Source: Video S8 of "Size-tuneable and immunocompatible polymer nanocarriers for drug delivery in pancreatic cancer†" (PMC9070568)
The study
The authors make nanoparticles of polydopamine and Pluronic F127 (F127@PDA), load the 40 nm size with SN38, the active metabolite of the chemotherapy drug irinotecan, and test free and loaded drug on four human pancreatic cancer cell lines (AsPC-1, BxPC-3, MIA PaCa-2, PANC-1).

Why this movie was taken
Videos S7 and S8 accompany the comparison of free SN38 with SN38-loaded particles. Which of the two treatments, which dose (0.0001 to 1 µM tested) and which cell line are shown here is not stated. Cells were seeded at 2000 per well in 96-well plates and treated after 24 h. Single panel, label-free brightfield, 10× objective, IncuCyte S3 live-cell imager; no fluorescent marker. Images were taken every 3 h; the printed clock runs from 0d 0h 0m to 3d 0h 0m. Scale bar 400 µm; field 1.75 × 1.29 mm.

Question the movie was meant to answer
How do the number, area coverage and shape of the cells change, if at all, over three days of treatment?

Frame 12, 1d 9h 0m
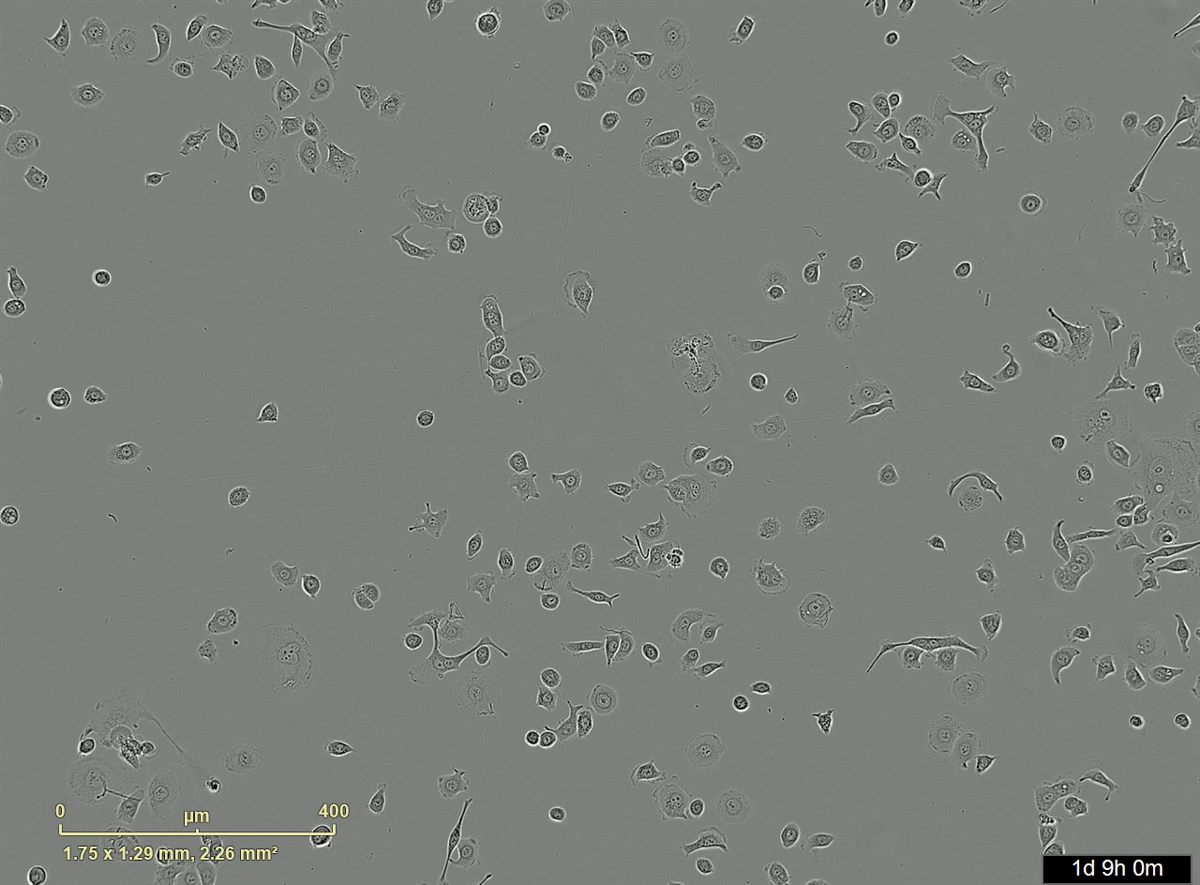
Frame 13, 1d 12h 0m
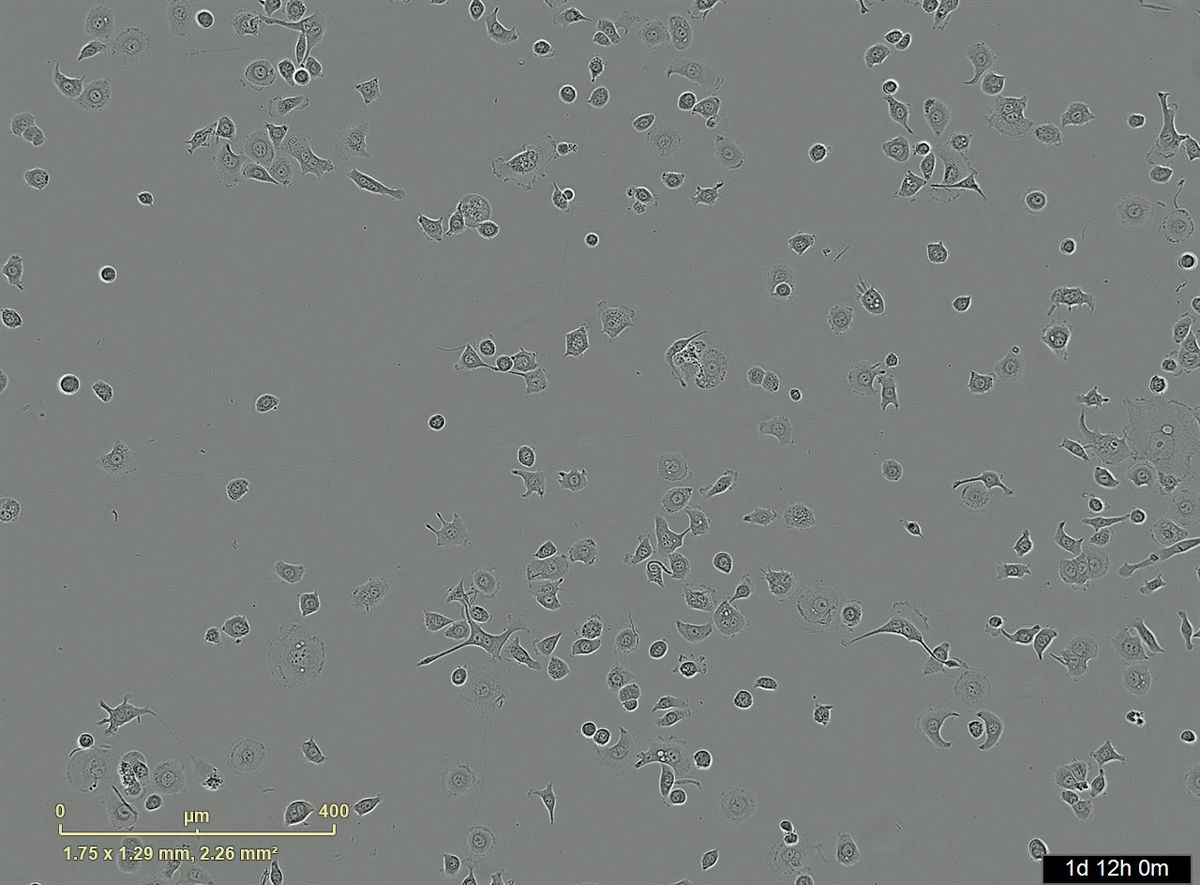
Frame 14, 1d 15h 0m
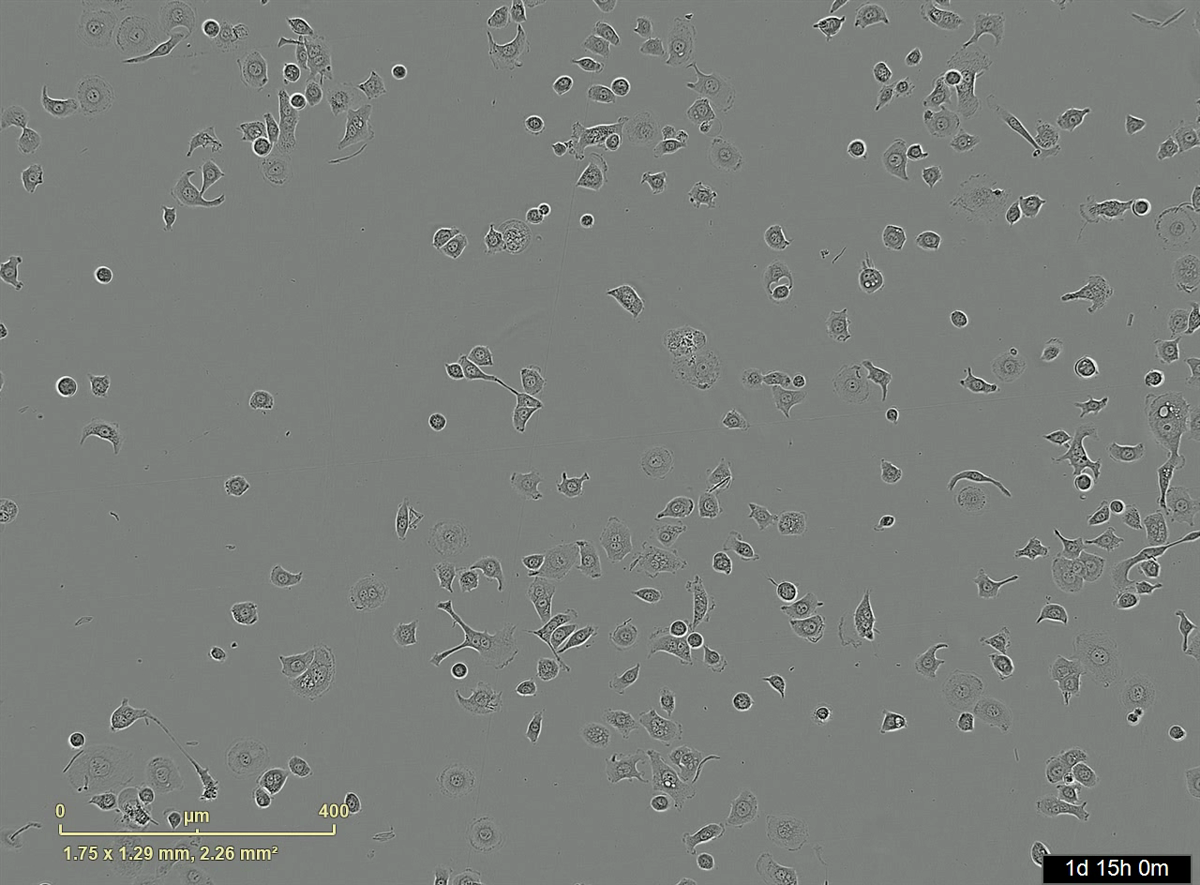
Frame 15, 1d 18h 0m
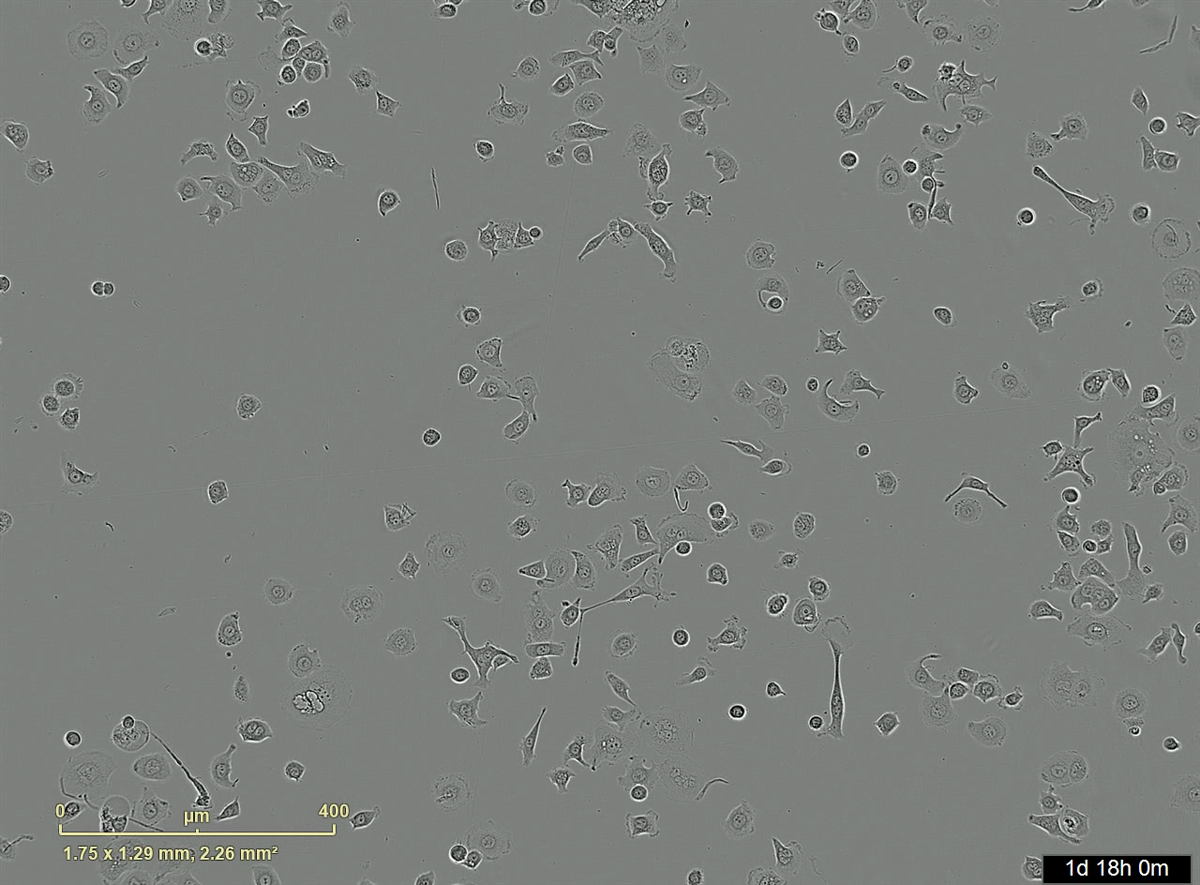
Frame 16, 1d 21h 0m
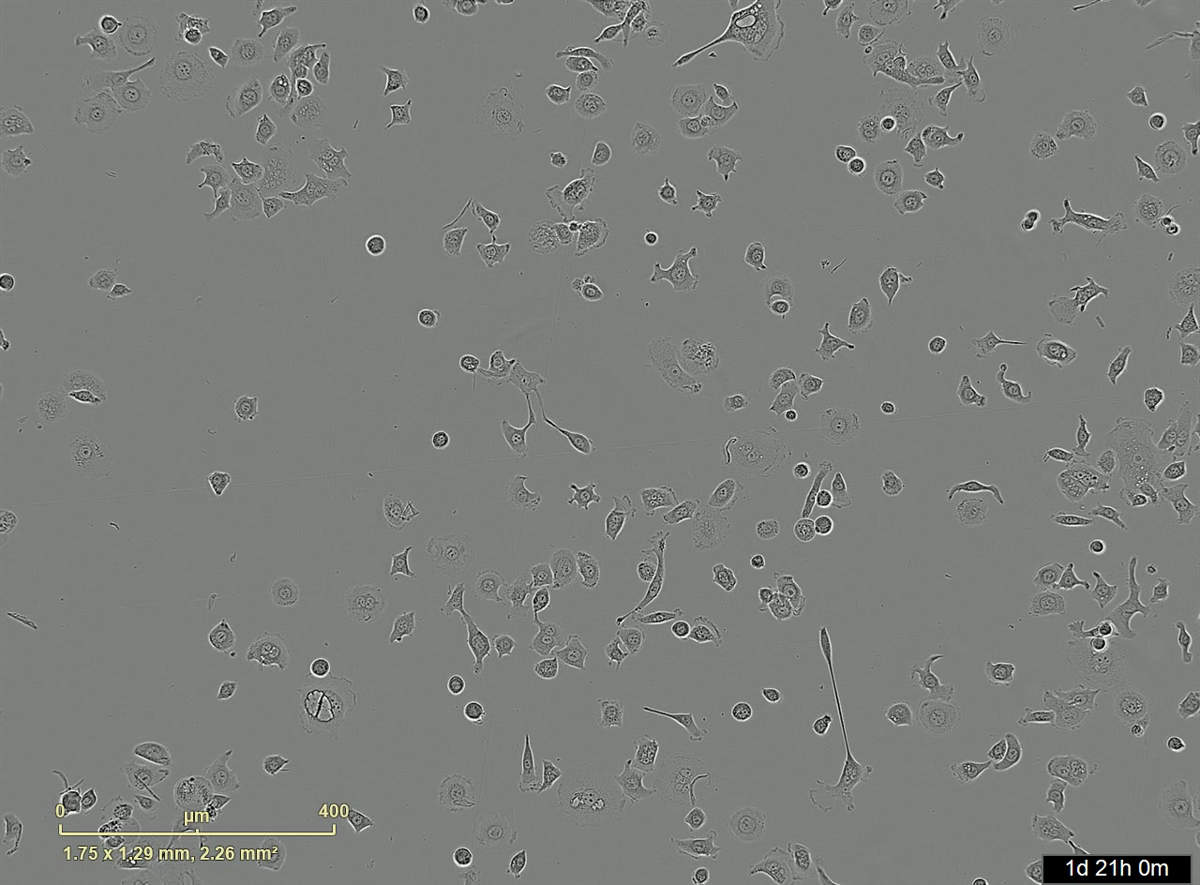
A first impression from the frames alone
Vacuoles may track cell contraction: large when the giant pulls in, small when it re-spreads. Seen: the giant is a thin sheet at 1d 9h to 1d 12h. It draws into a pear-shaped body with a large bright vacuole at 1d 15h, then re-spreads at 1d 18h as the vacuole gives way to small vesicles. At 2d 0h it is narrower again and carries enlarged vesicles. A nearby rounded, vacuolated cell also flattened between 1d 15h and 1d 18h. Known: in other adherent cells, a fast loss of spread area or a change in osmolarity can trap membrane and fluid in transient vacuole-like compartments. Inference: some vacuoles here may be a mechanical store of membrane and fluid rather than drug damage. The notes treated vacuolation and shape cycling as separate. Only about two cycles of one cell support the link.

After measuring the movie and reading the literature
Vacuole grew before one giant cell contracted
In one giant pancreatic cancer cell the large fluid vacuole had already reached almost full size while the cell was widely spread, so its later contraction did not make that vacuole, although a second giant in a companion movie was most vacuolated when smallest.

Do vacuoles in a giant pancreatic cancer cell act as a mechanical store, large when the cell pulls in and small when it spreads? The deciding tests (minute-scale imaging, a fluid-phase dye, blocked contraction) cannot be run here. The evidence is three hand-measured cells at 3 h intervals.

The shape sequence in the main movie is real: thin sheet, then a pear with a large bright vacuole at 1d 15h, then a sheet with small vesicles. But the first reader missed that the vacuole was already large in the sheet. Its diameter was 6.2, 10.1 and 12.9 um in frames 11 to 13 and 13.3 um in the contracted frame 14, while outlined area went 6342, 5859, 9126, then 3772 um2, with frames 12 and 13 cut by the image edge. In this 1 of 1 giant, contraction did not make the large vacuole. It did bring more small vesicles and stronger contrast, and total bright pixels lean towards the first reader's rule (about -0.61, n 7, not significant).

The neighbour flattens as described but shows no relation between area and vacuoles (rho -0.17, n 12), although one contraction, frames 22 to 23, goes with an increase.

The S7 giant is the best evidence for a link. Its vesicles first became clear in a contraction, most filling came after its area fell, and area is inversely related to the size of the five largest (rho -0.72, n 12 linked frames). Against a direct link, filling rose from 43 to 189 um2 while the cell stayed wide, fell during the strongest late contraction, and same-interval changes are unrelated (rho -0.19, p 0.57). A shared cause, or vacuoles limiting spreading, fits at least as well.

Re-spreading does not reliably clear vacuoles: they fell in 2 of 6 widening episodes in these three cells.

Known mechanical dilations form almost at once and resorb in minutes (PMC4490354); these last hours. Slow fluid uptake and enlargement followed by break-up is the better fit, but the origin is inferred. The nearest result is a giant vacuole in detached cells that breaks up on re-adhesion (PMC11542918); all that is left as new is a similar sequence in an attached cell.

The source paper's SN38 figures and the supplement parts examined show confluence, growth and viability, not vacuoles. Drug cause cannot be judged, since treatment, dose and line are unstated.

Verdict: sequence partly confirmed, mechanical-store reading not supported, but not excluded for the small vesicles or for the S7 cell.

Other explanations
1. Mechanical store (about 12% as the main cause of the large vacuole). For: the S7 level correlation, first S7 vesicles at a contraction, small vesicles at contraction in the main giant. Against: the main vacuole formed while spread; S7 same-interval changes rho -0.19, p 0.57, and area change leading vacuole change rho -0.01. By arithmetic, a 13.3 um sphere holds about 556 um2 of membrane against more than 5350 um2 of projected area lost, and it already held about 523 um2. The many S7 vesicles could hold an amount comparable with the area lost, so the area budget does not exclude storage there. Vacuole-like dilations in PMC4490354 form almost at once and resorb in minutes.
2. Reverse or common cause (about 20%): vacuolation and loss of spreading are joint stress responses, or vacuoles limit spreading. In S7 vacuole change leading area change gave rho -0.58, p 0.08, suggestive only.
3. Optics alone (about 5%): thicker cells give more contrast. It contributes, but the ring was plain in the flattest frame (13) and gone in the flat frame 15.
4. Wrong cell linked over 3 h (about 3% for frames 11-15).
Drug damage as the cause is untested: no matched untreated movie and the treatment is not stated.

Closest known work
PMC11542918 (passages opened), the nearest: detached, actin-disrupted epithelial cells including PANC-1 form a giant single vacuole by a macropinocytosis-like process; on re-adhesion it breaks into smaller vacuoles that vanish as cells spread. Same: large-to-small break-up with spreading. Left as new: only that a similar sequence was seen in an attached giant, where the vacuole grew while spread.
PMC4490354 (passages opened): reservoirs and vacuole-like dilations after stretch release or osmotic change; the same idea as the first reader's, but over minutes and with an applied trigger.
PMC9630563 (passages opened): review of macropinosome shrinkage and fragmentation in immune cells; same large-to-small order, faster.
Listings only, not opened: PMC9944300 (inverse-bleb giant vacuoles), PMC4329815 (methuosis), PMC6199859 (drug-induced giant cells). Two searches for SN38 or camptothecin vacuolation found no match.

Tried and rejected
Automatic segmentation of the neighbour merged cells; replaced by hand outlines. Whole-field ring counts miss vacuoles plainly seen in S7 frames 19-20 and were not validated in S1/S2, so no control claim is made. Global shifts were scattered; no drift correction. S7 outlines are approximate ellipses, so small area changes there are unreliable. Other S7 giants were seen but not tracked. I first took S7 filling as starting before any contraction; frames 15-16 contradict that and the claim was narrowed.

